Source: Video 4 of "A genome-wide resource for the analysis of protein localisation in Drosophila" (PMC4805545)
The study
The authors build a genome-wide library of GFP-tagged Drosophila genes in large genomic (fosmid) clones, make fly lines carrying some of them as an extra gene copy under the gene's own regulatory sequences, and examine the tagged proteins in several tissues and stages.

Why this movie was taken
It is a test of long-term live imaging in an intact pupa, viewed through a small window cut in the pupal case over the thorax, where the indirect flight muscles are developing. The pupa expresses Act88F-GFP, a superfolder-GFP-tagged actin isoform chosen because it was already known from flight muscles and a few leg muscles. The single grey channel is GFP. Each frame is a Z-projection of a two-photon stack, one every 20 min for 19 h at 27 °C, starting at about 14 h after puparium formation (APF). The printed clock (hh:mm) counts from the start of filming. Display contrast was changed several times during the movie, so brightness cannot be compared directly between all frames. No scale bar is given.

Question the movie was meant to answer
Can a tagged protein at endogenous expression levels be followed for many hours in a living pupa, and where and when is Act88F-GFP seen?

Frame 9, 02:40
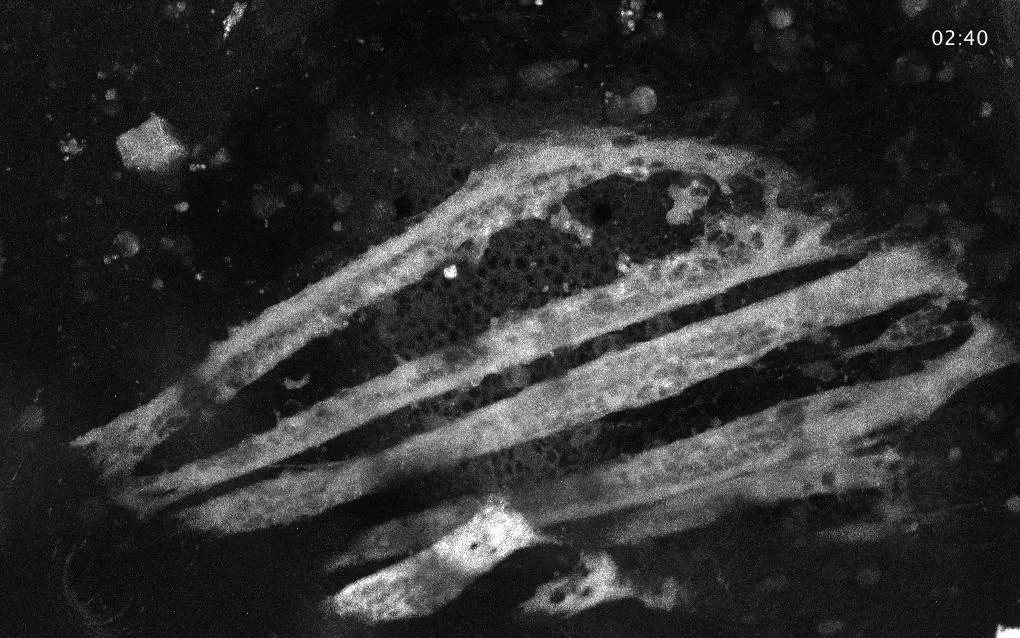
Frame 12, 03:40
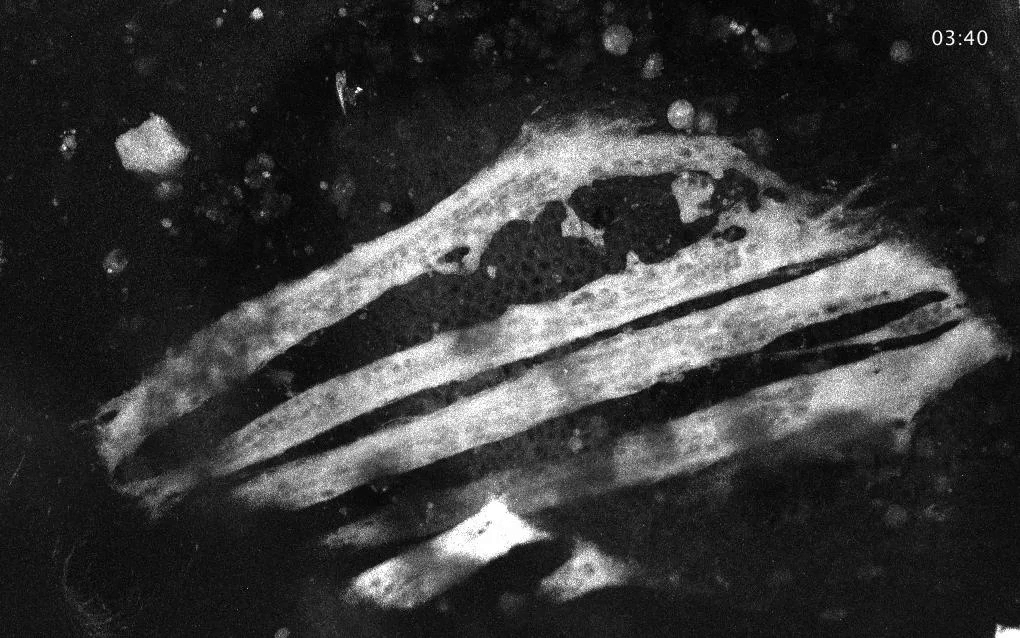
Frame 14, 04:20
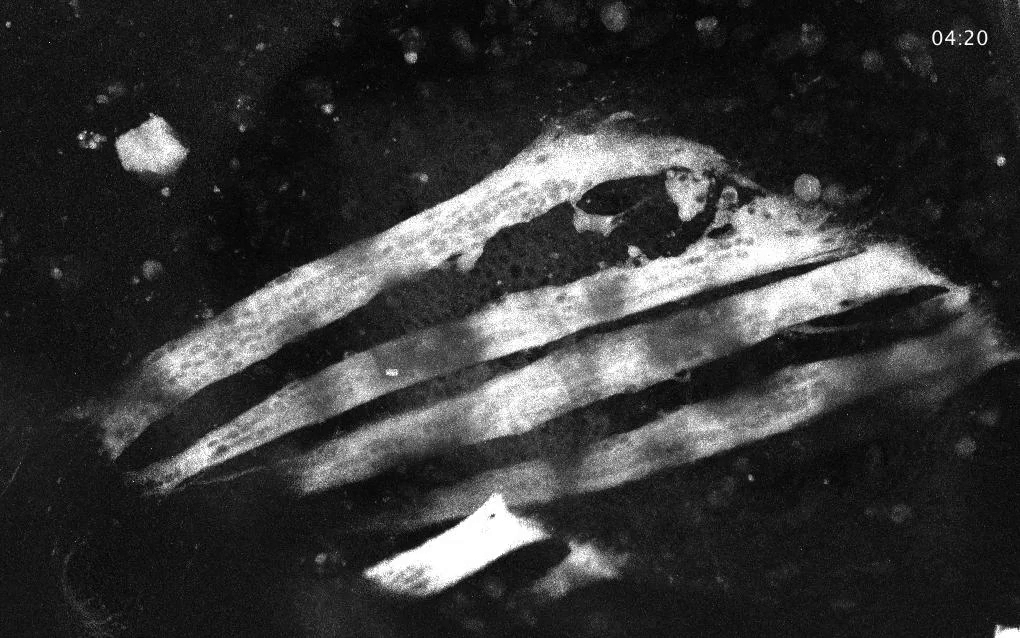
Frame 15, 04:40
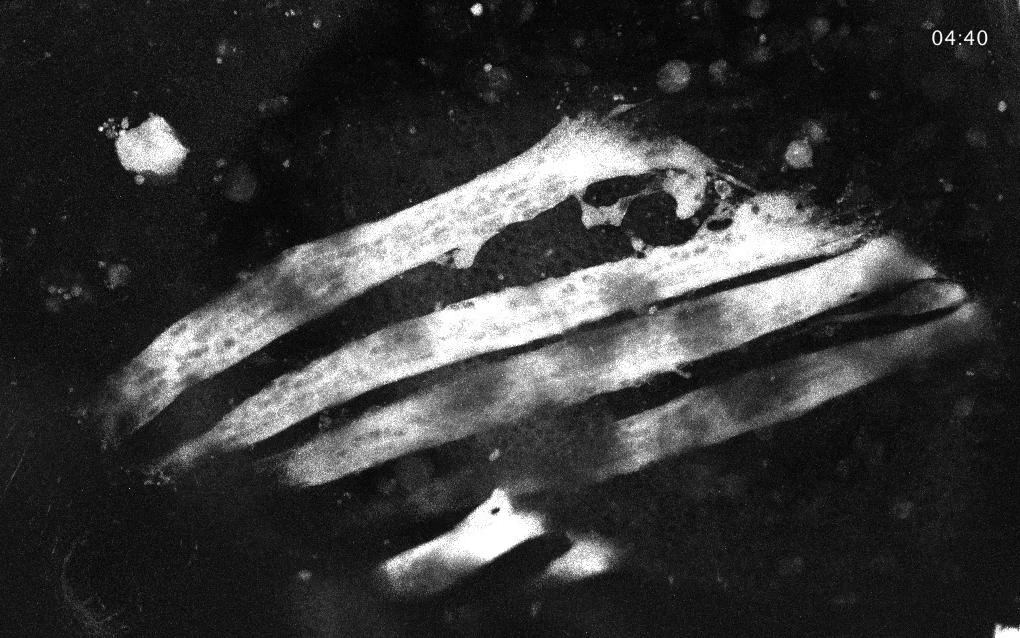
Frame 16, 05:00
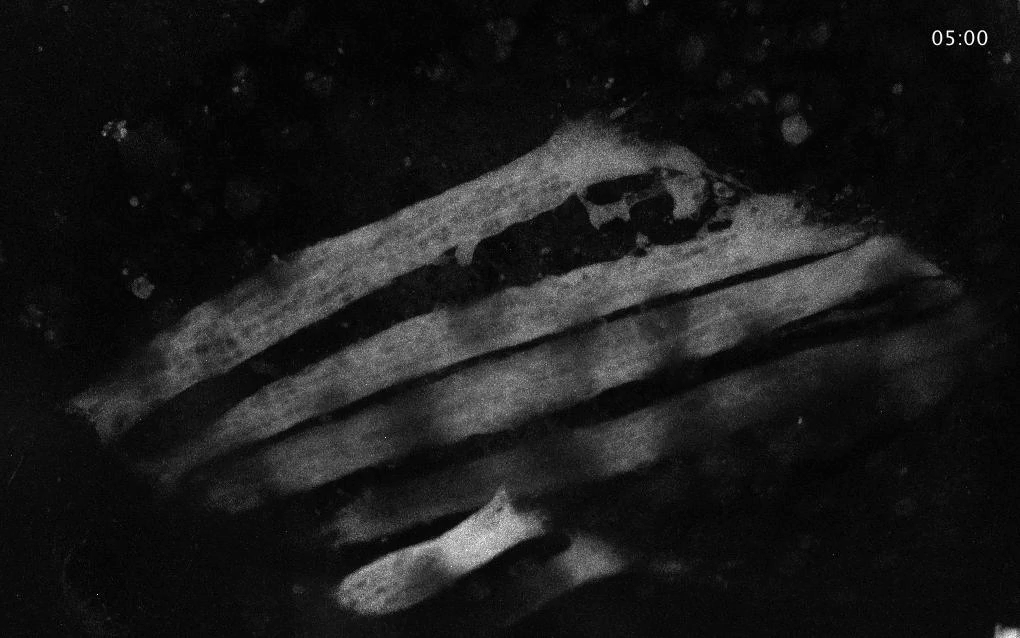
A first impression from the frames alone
The upper fibre may build its end at a bend in the arch before the piece beyond the bend is cut off. Seen: at 02:00–03:00 the upper myotube curves continuously over the gap into a nucleus-rich bridge with the second. By about 03:40–04:40 a pointed, spiky peak has formed at the top of the arch while the arch beyond it is still connected. That distal piece then thins, breaks at about 05:20–05:40, and the fibre squares off at the peak. Established: larval templates split, and myotube tips attach to tendon cells. Inference: the final end of this fibre may be a new attachment made along the side of the template, and tension on it could tear away the bridge. Splitting and end formation would then be mechanically linked, with the order attachment first, severing second.

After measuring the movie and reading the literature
A flight muscle's end forms at a bend
At one of three bridged muscle ends visible in one living fly pupa, a developing flight muscle carried fine protrusions along the side of a bend and squared off its end there, while the piece beyond the bend, already thinning, was gradually pinched off; what causes this was not tested.

What cannot be tested comes first: this movie has one GFP channel, projected, at 20 min intervals, so tendon contact, integrin, force and depth are out of reach. The event is seen at 1 of 3 bridged muscle ends in one pupa, and no other movie repeats it.

Adult dorsal flight muscles form when myoblasts fuse to three surviving larval muscles, each of which splits in two. Their ends send out protrusions, start attaching to tendon cells at 12-16 h APF, then build tension and compact. The first reader proposed that one fibre builds its end on the side of an arch and that tension from it tears off the piece beyond.

The scene is real. From 02:00 to 03:00 the upper fibre arches into its neighbour. Fine protrusions line its outer flank. By 04:40-05:20 they remain only around one point, where the edge turns by 48-60 and then 63-69 degrees; that point becomes the upper corner of the square end. A boundary between fibre and arm appears at 05:20-05:40. Drift, saturation and the contrast reset do not explain it.

The order needs correcting. The bridge's weakest point falls from 0.57 of muscle brightness at 01:20 to 0.30 at 03:00 and 0.15 at 04:20, before the corner is sharp. Only last threads outlast the corner.

Tearing is weakly supported. The corner moves toward the bridge and two remnants converge from 125 to 58 px. At the left end of the same pair a bridge disappears by 04:00-04:20 with no bend, before those ends square off. In favour of pulling, the dim gap beside fibre 2 widens to about 50 px by 03:40-04:00, then stops; a retracting arm would look the same.

Three results count against my own reading that the end is built on the flank. The other two bridged ends show no flank corner. The protrusion signal does not rise at the future corner; it only lasts longest there. And the corner drifts about 30 um, so it is not shown to be anchored. Passive straightening, with the corner merely where a slack arm hangs off, remains a serious rival at about 25%; I give mine about 50%.

The source prints before and after stills without comment. Papers opened describe protrusions at ends, tension and splitting; passages read give no flank-built end, but the key 2014 study was not opened. What remains new is the place and order of events at one end.

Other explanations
(1) Tension at a new attachment tears the bridge (first reader). For: the fibre straightens, the corner sharpens, last threads outlast it, and the dim gap widens to ~50 px by f12-13. Against: the corner moves TOWARD the bridge, the arm shortens (125 to 58 px), the gap stops widening before the corner is sharp, no snap recoil seen (20 min sampling could miss it), and the left bridge breaks with no corner. About 15%; a role in the last threads is not excluded.
(2) The fibre straightens or compacts and the corner is only where a slack arm hangs off; no new attachment on the flank. For: corner and remnant A advance together, the corner is not fixed, the halo does not grow at the site. Against: protrusions lie at the future corner before the angle is sharp, and last longest there. About 25%.
(3) Projection: arch and square end are different fibres at different depths. For: Z-projection. Against: continuous arch of similar brightness through f14-15 and a boundary that develops at f16-18. About 5%.
(4) An unusual split or injury in this pupa from the window or imaging: untestable with one pupa, about 5% as a full explanation.

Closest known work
Nearest opened: PMC6005683: flight myotubes develop dynamic leading edges at both ends and start tendon attachment at 12-16 h APF (citing Weitkunat 2014), then build tension and compact. Same muscle and stage; in passages read, no end on a flank and no discarded end piece. What is left as new: only the position (flank, at a bend) and the order relative to bridge loss, at one end.
PMC6127725 (opened): filopodia are suppressed as integrin attachment forms in embryonic muscles, citing the same for flight muscle. Same fade; concerns tips.
PMC11601212 (opened): live imaging of flight-muscle splitting; Antp knockdown delays splitting and fusion, some fibres detach. Passages read do not address end position.
PMC3759402 (opened): Rab11 loss blocks splitting; membrane addition proposed. An alternative to tearing.
PMC10151533 (opened): tendon review; filopodia grow from both extremities.
Also opened, not relevant: PMC11943184 (beetle anatomy). Weitkunat 2014, the most relevant paper, and Fernandes 1991 are known only through citations; Roy 1998 (PMC2137184) was not available.

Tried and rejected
Strict order peak first, thinning second: rejected. First peak finder jumped to drifting round cells, replaced by a filtered outline. Bridge connectivity after frame 14: unreliable, since curled remnants and neighbours rejoin the path. Tracking in fibre bodies and fibre 2: slid along repetitive texture (scores 0.41-0.92), not used; remnant tracks kept. Late fate of the piece: a dimmer lump seems to become an elongated object up to 19:00 and the ratio falls from ~1 to ~0.1, but fixed boxes, overlap and depth make identity insecure; no claim. Filopodial lengths, tendon contact, force: not measurable.

